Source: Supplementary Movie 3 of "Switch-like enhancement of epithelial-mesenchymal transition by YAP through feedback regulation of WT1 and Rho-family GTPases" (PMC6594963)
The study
The authors grow sheets of MDCK cells (dog kidney epithelium) inside a stencil, lift the stencil so the sheet can expand, and test how the nanoscale texture of the surface affects cell migration and sheet integrity. The textured surface, called NRA, is an array of parallel ridges (800 nm wide, 800 nm apart, 800 nm high) meant to mimic aligned matrix fibres.

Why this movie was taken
It is part of the basic description of the cytoskeleton in cells at the boundary of a sheet on NRA, with no drug or knockdown mentioned. Green is the microtubule label, most likely GFP-α-tubulin, as the authors used MDCK cells carrying it. Two panels: top, "Tip", at the tip of a finger-like projection of the sheet edge; bottom, "Convex", in what the authors call the convex region of the boundary. The ridge direction is not marked. The printed clock runs from 10 to 540 min over 54 frames, about 10 min per frame. Scale bar 20 µm.

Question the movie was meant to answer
How are microtubules arranged in cells at these two positions of the sheet boundary, and does the arrangement change over time?

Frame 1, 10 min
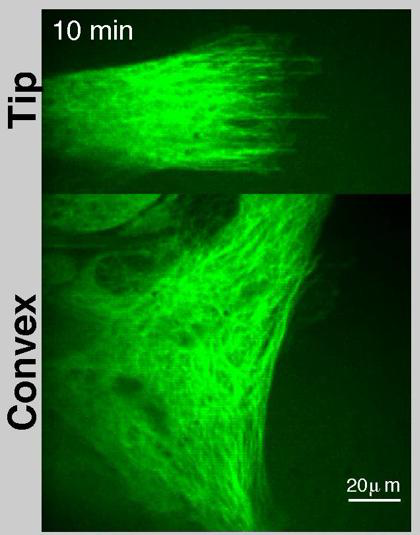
MDCK cells form a cohesive epithelial sheet, joined by cadherin junctions, that spreads into open space once the stencil is lifted. Some edge cells become leaders of finger-like projections, while others along the boundary are commonly held in tension by a contractile actomyosin cable. Microtubules, here probably carrying GFP-α-tubulin, are dynamic polymers that in migrating cells carry cargo and signals toward the front and help maintain polarity. The movie asks whether their arrangement depends on where a cell sits on the boundary, and whether it lasts.

The two positions already differ. At the finger tip, microtubules run nearly parallel along the finger's axis, dense in the cell body and separating at the front into thin, straight bundles that reach toward free space. That fits a cell polarized outward, and the straightness suggests that the ridges run along this axis and guide the protrusions, though their direction is unmarked. In the convex region, microtubules next to the free edge instead run along it in a smooth, inward-bowed band, with a more tangled mesh deeper in the cell. An edge under tension could produce this, but actin and force are not shown. One frame cannot reveal movement or stability.

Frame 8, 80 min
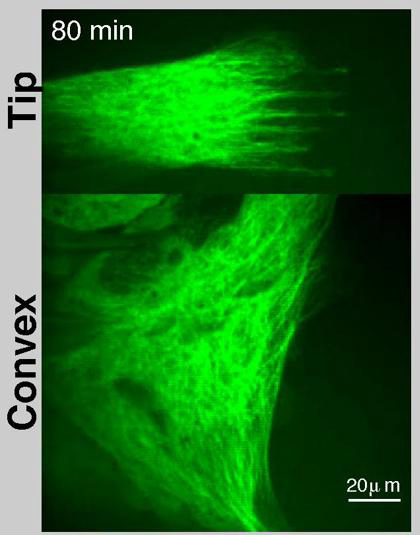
The finger-tip cell is extending its front faster than its body follows, but the body is moving too. Until about 60 min, its microtubule bundles lengthen and shorten with no net advance; by 80 min, the leading ones reach roughly 7 µm farther out, while the forward edge of the dense array gains about 4 µm. The bundles stay straight and parallel but become more separate, as if the front were dividing into narrow protrusions. This strengthens the case for ridge guidance, though the ridges are still unmarked. Individual microtubules typically grow several micrometres per minute, so this slower advance is probably limited by protrusion and adhesion rather than polymerization; 10-minute sampling cannot resolve single-filament dynamics.

At the convex boundary, the edge-following band persists while its inward-bowed stretch creeps outward by about 3 µm. Its filaments rearrange locally, so this is a maintained orientation rather than a frozen array. Where the edge sits farthest forward, a faint fringe of looping microtubules, already there at the start, reaches 15–20 µm beyond the band around 40 min and is drawing back by 80 min, without turning the band outward. The deeper mesh also remodels without aligning outward, consistent with weaker outward polarity there.

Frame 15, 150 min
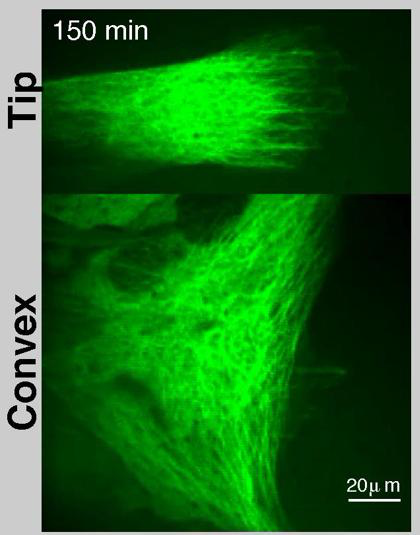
The finger-tip cell glides forward while its front fluctuates. The forward edge of its dense microtubule array gains about 3 µm, and the sparser zone behind the array encroaches by about 5 µm, so the array shifts forward with slight shortening rather than spreading out of a stationary body. Meanwhile, the long leading bundles from 80 min shorten by about 7 µm by 110 min. By 150 min, faint filaments reach nearly the same distance again, some curving or looping at their ends, perhaps where they meet the leading membrane. The earlier burst of extension was thus partly transient, but the outward alignment lasts.

In the convex region, the edge bulges out by about 3–4 µm, flattening its inward bow, and its band loosens into separate strands still running along the boundary. From about 120–130 min, one thin, straight, microtubule-containing process grows across that orientation, with fainter, shorter ones beside it, reaching nearly 20 µm by 150 min. If both panels share an orientation, it parallels the tip bundles, suggesting that a ridge guides it. Edge cells here can evidently protrude locally without reorienting their main array.

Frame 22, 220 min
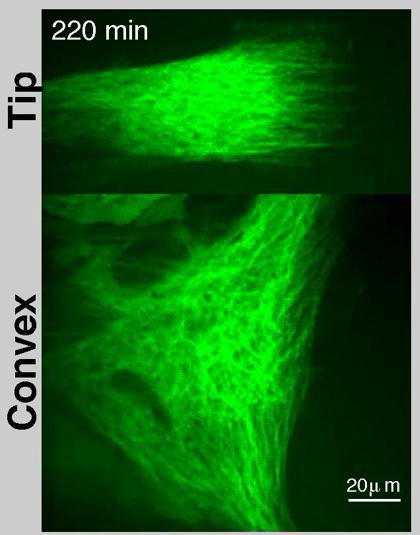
The convex edge is advancing slowly as a broad front, not through its narrow process. That process keeps most of its length until about 170 min, then its tip draws back roughly 10 µm as the neighbouring edge microtubules move out by about 3–5 µm, leaving only a faint stub by 220 min. It was therefore a transient probe that never became a finger, perhaps because its adhesions failed or edge tension overcame it; neither is labelled. As it shortens, a second, fainter looping fringe emerges farther along the edge at about 210–220 min. The outer strands spread farther apart yet still run along the boundary, so this orientation survives modest spreading. Deeper in, the mesh opens into loops and curved bundles without turning outward.

The finger-tip cell turns over its front while advancing. Its dense microtubule array moves forward by about 6 µm and the sparse zone behind it by about 5 µm, so body and front travel together. Its leading bundles reach about 8 µm farther by 170 min, then settle some 5 µm ahead of where they were at 150 min. Faint, straight filaments appear along one flank, broadening the front in parallel with the existing array. Narrow protrusions thus fluctuate around a steadily moving cell.

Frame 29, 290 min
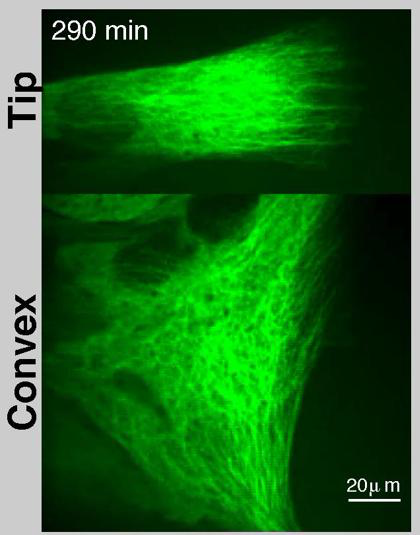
The finger-tip cell keeps moving forward at a steady, slow pace while its thin probes come and go. A few microtubule bundles lengthen by about 5–10 µm around 240–260 min, then give most of that back by 280–290 min, yet the dense array behind them gains about 4 µm. The longest bundles therefore do not set the pace of the cell; stable adhesion or traction probably does. Behind the array, a darker zone with fewer microtubules enters view as a rounded region, its front advancing about 7 µm, and the array draws into a bright convergence beside it. This zone could be the nucleus, and the convergence an organizing region or simply bundles crowding past it; neither is labelled. Along one flank, a faint veil of filaments spreads outside the main array, but the leading bundles stay within roughly 10° of the finger's axis. If ridges guide these bundles, they do so strongly.

The convex edge creeps outward by about 2–3 µm along its inward-bowed stretch and hardly at all elsewhere. Its outer strands still follow the boundary, and the deeper mesh keeps remodelling without an outward axis. A faint, short process about 10–15 µm long appears across the edge around 270 min, but the edge array does not turn to follow it.

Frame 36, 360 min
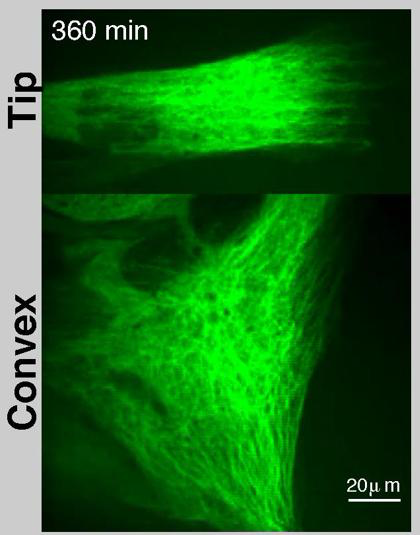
The finger-tip cell advances front and rear together, with its rear a little faster. The darker zone behind the dense microtubule array is now clearly an oval poor in microtubules, which moves forward about 8 µm, while the forward edge of the array gains about 5 µm. The oval is probably the nucleus, though it is unlabelled. If so, the dense array lies mostly ahead of the nucleus, consistent with outward polarity, and the nucleus is slowly closing on it. Pulling by motors on microtubules or rear actomyosin contraction could drive this; neither is shown.

The leading bundles reach roughly 5 µm farther overall. Along one flank, the faint veil of filaments fades by about 350–360 min. The bundle bordering that side draws back slightly, then lengthens about 10 µm from 320 min, ending in a small hook, perhaps bent against the membrane. Most other bundles stay close to the finger's axis.

The convex edge gains only a micrometre or two, and its microtubules still follow the boundary.

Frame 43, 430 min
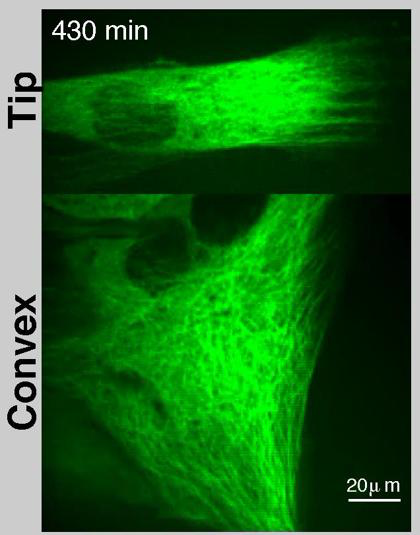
The finger-tip cell continues its steady advance, and its probes still fluctuate on top of it. The probable nucleus stands out as a broad oval whose front moves another 8 µm or so and whose rear moves about 6 µm, while the dense microtubule array ahead of it extends by about 5 µm. Nucleus and array thus keep their order, preserving the cell's outward polarity, as the distance between them and the front shrinks slightly. Fine axial filaments cross the oval, probably passing above or below it, so it reduces microtubule density rather than excluding them.

The hooked flank bundle first extends roughly another 10 µm, to about 390 min, then withdraws by about 410 min without turning the cell. Parallel bundles persist ahead, tilting outward only at the outermost flank. By 430 min, a small fringe appears beside the cell's other flank, level with the nucleus, as if a thin lateral protrusion were starting.

At the convex boundary, the edge moves about a micrometre or less in most places. Deeper mesh and inner bundles rearrange, but the outer microtubules still follow the boundary, so remodelling continues without outward reorientation.

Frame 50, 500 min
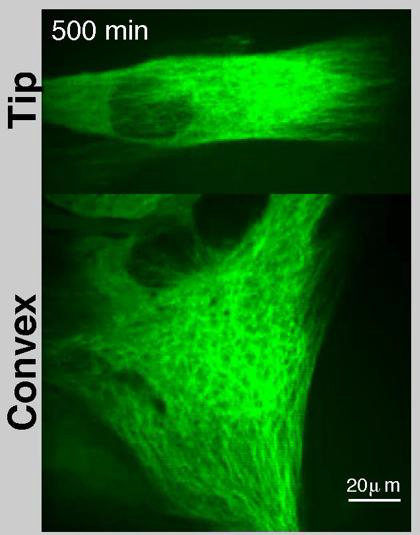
The finger-tip cell keeps moving forward as a unit and is now also widening. The probable nucleus advances another 6–7 µm, and the dense microtubule array ahead of it moves about 5 µm, with the farthest bundles gaining about as much. The array has filled much of the ground between the leading bundles, so narrow protrusions seem to be followed by a broader, microtubule-filled front. Behind the nucleus the cell tapers, as expected if the rear is being stretched between an advancing body and attached followers, though actomyosin contraction could also narrow it.

The fringe beside one flank grows into a thin, sheet-like protrusion about 10 µm wide by 460–470 min, outlined by faint microtubules. Its leading corner then sweeps forward along the flank at roughly 25 µm per hour, several times faster than the cell. Beneath it, the dense array bulges outward by about 4–5 µm, so this lateral probe is at least partly filled, although the main axis does not turn toward it.

At the convex boundary, the edge gains at most a couple of micrometres and its microtubules still run along it. Deeper in, fine filaments fan across a sparse oval region, so local remodelling continues without an outward-polarized array.

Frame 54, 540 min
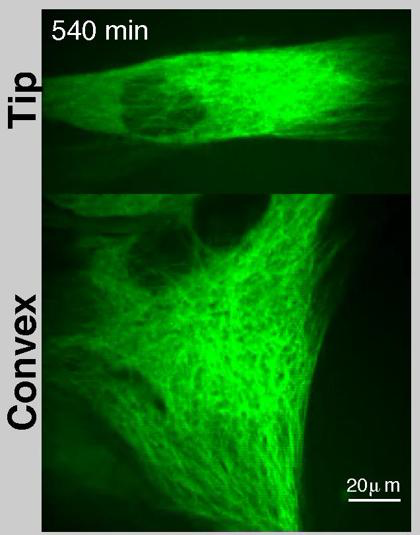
The finger-tip cell carries its nucleus forward at an unchanged pace while its front advances more slowly. The probable nucleus gains about 4–5 µm in 40 min, but the dense microtubule array and its leading bundles gain only about 2–3 µm, so the distance between nucleus and front shrinks further. Some filaments crossing the nuclear region are now oblique and branched rather than purely axial. The thin sheet beside the flank narrows to a faint strip, while the flank that bulged beneath it stays widened.

At the convex boundary, fine strands splay a micrometre or two outward where the edge sits farthest forward, while the inward-bowed stretch stays put. The deeper mesh rearranges at about the same coarseness, still without an outward axis.

Over nine hours, both arrangements outlast continual remodelling: axial at the tip, edge-parallel in the convex region. Boundary position, ridge guidance and cell shape could each set this. In fly epithelia, microtubule alignment follows the cell's shape (PMC5093320), and in carcinoma cells microtubules are held within nanogrooves (PMC6226003). One example of each site, without the same label on a flat surface, cannot separate these causes.

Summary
MDCK cells at a sheet edge combine outward migration with attachment to neighbours, and their microtubules follow each cell's polarity. At the finger tip, the cell glides forward throughout, keeping an axial array ahead of a probable nucleus. The dense array's forward edge gains about 34 µm from 10 to 540 min, close to 4 µm per hour; the nuclear oval, fully in view by about 290 min, moves nearly 6 µm per hour and so slowly closes on the front. Thin leading bundles lengthen and shorten repeatedly on top of this (peaks near 80–90, 170, 240 and 390 min), with a net gain of about 27 µm. From 430 min, a thin sheet spreads beside one flank, and the cell widens beneath it. The body is therefore never held in place. The pace is slow: sheets on ridges in the authors' migration movie advance well over 100 µm in six hours.

In the convex region, the inward-bowed stretch of the edge gains roughly 13–15 µm, mostly by 290 min, then almost stalls, while the part already farthest forward moves only a few micrometres. The bow flattens. The outer microtubules loosen but stay along the boundary, and the deeper mesh remodels without an outward axis. Faint fringes and processes appear across the edge and withdraw; the clearest, nearly 20 µm long at 150 min, is a stub by 220 min. Ridge guidance and edge tension are plausible causes, but neither is shown.

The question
The movie answers the descriptive question fairly clearly for these two sites. Tip microtubules run along the finger axis, ending in parallel bundles toward free space. Convex microtubules run along the free edge, with a mesh of no preferred direction deeper in. Both patterns are present at 10 min and persist at 150, 290, 430 and 540 min. Details change: most tip bundles stay within about 10° of the axis, but the zone of separate bundles shortens, and the convex band loosens by 150 min. The answer is only partial for generality and cause: there is one example of each, no microtubule movie on a flat surface, no marked ridges, and sampling too slow for single-filament dynamics.

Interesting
First, the tip cell's dense array and nucleus catch up with its front: the zone of separate bundles shrinks from about 27 to 20 µm (10 versus 540 min), and nucleus to array front from about 66 to 56 µm (150 versus 540 min). Probing may precede consolidation by stabilized microtubules. I am fairly sure of the change, though dim bundle ends are hard to place, and not of the mechanism; imaging EB1, paxillin and membrane together, with low-dose nocodazole, would test it.

Second, the convex process at 150 min crosses the edge array and parallels the tip bundles, then fails, as does a shorter one near 270 min. Ridges may permit local protrusion that edge tension suppresses. These are two events, so confidence is low; rotating the ridges and cutting the edge by laser, with actin labelled, would test it.

Third, the convex site has microtubule-poor ovals, possibly nuclei, set back from the edge, with the dense mesh between them and free space. Front–rear organization might thus exist without outward filament alignment. Confidence is low because cell borders are unlabelled; nuclear, centrosome and junction markers would show which cell owns each oval and whether its centrosome faces outward.

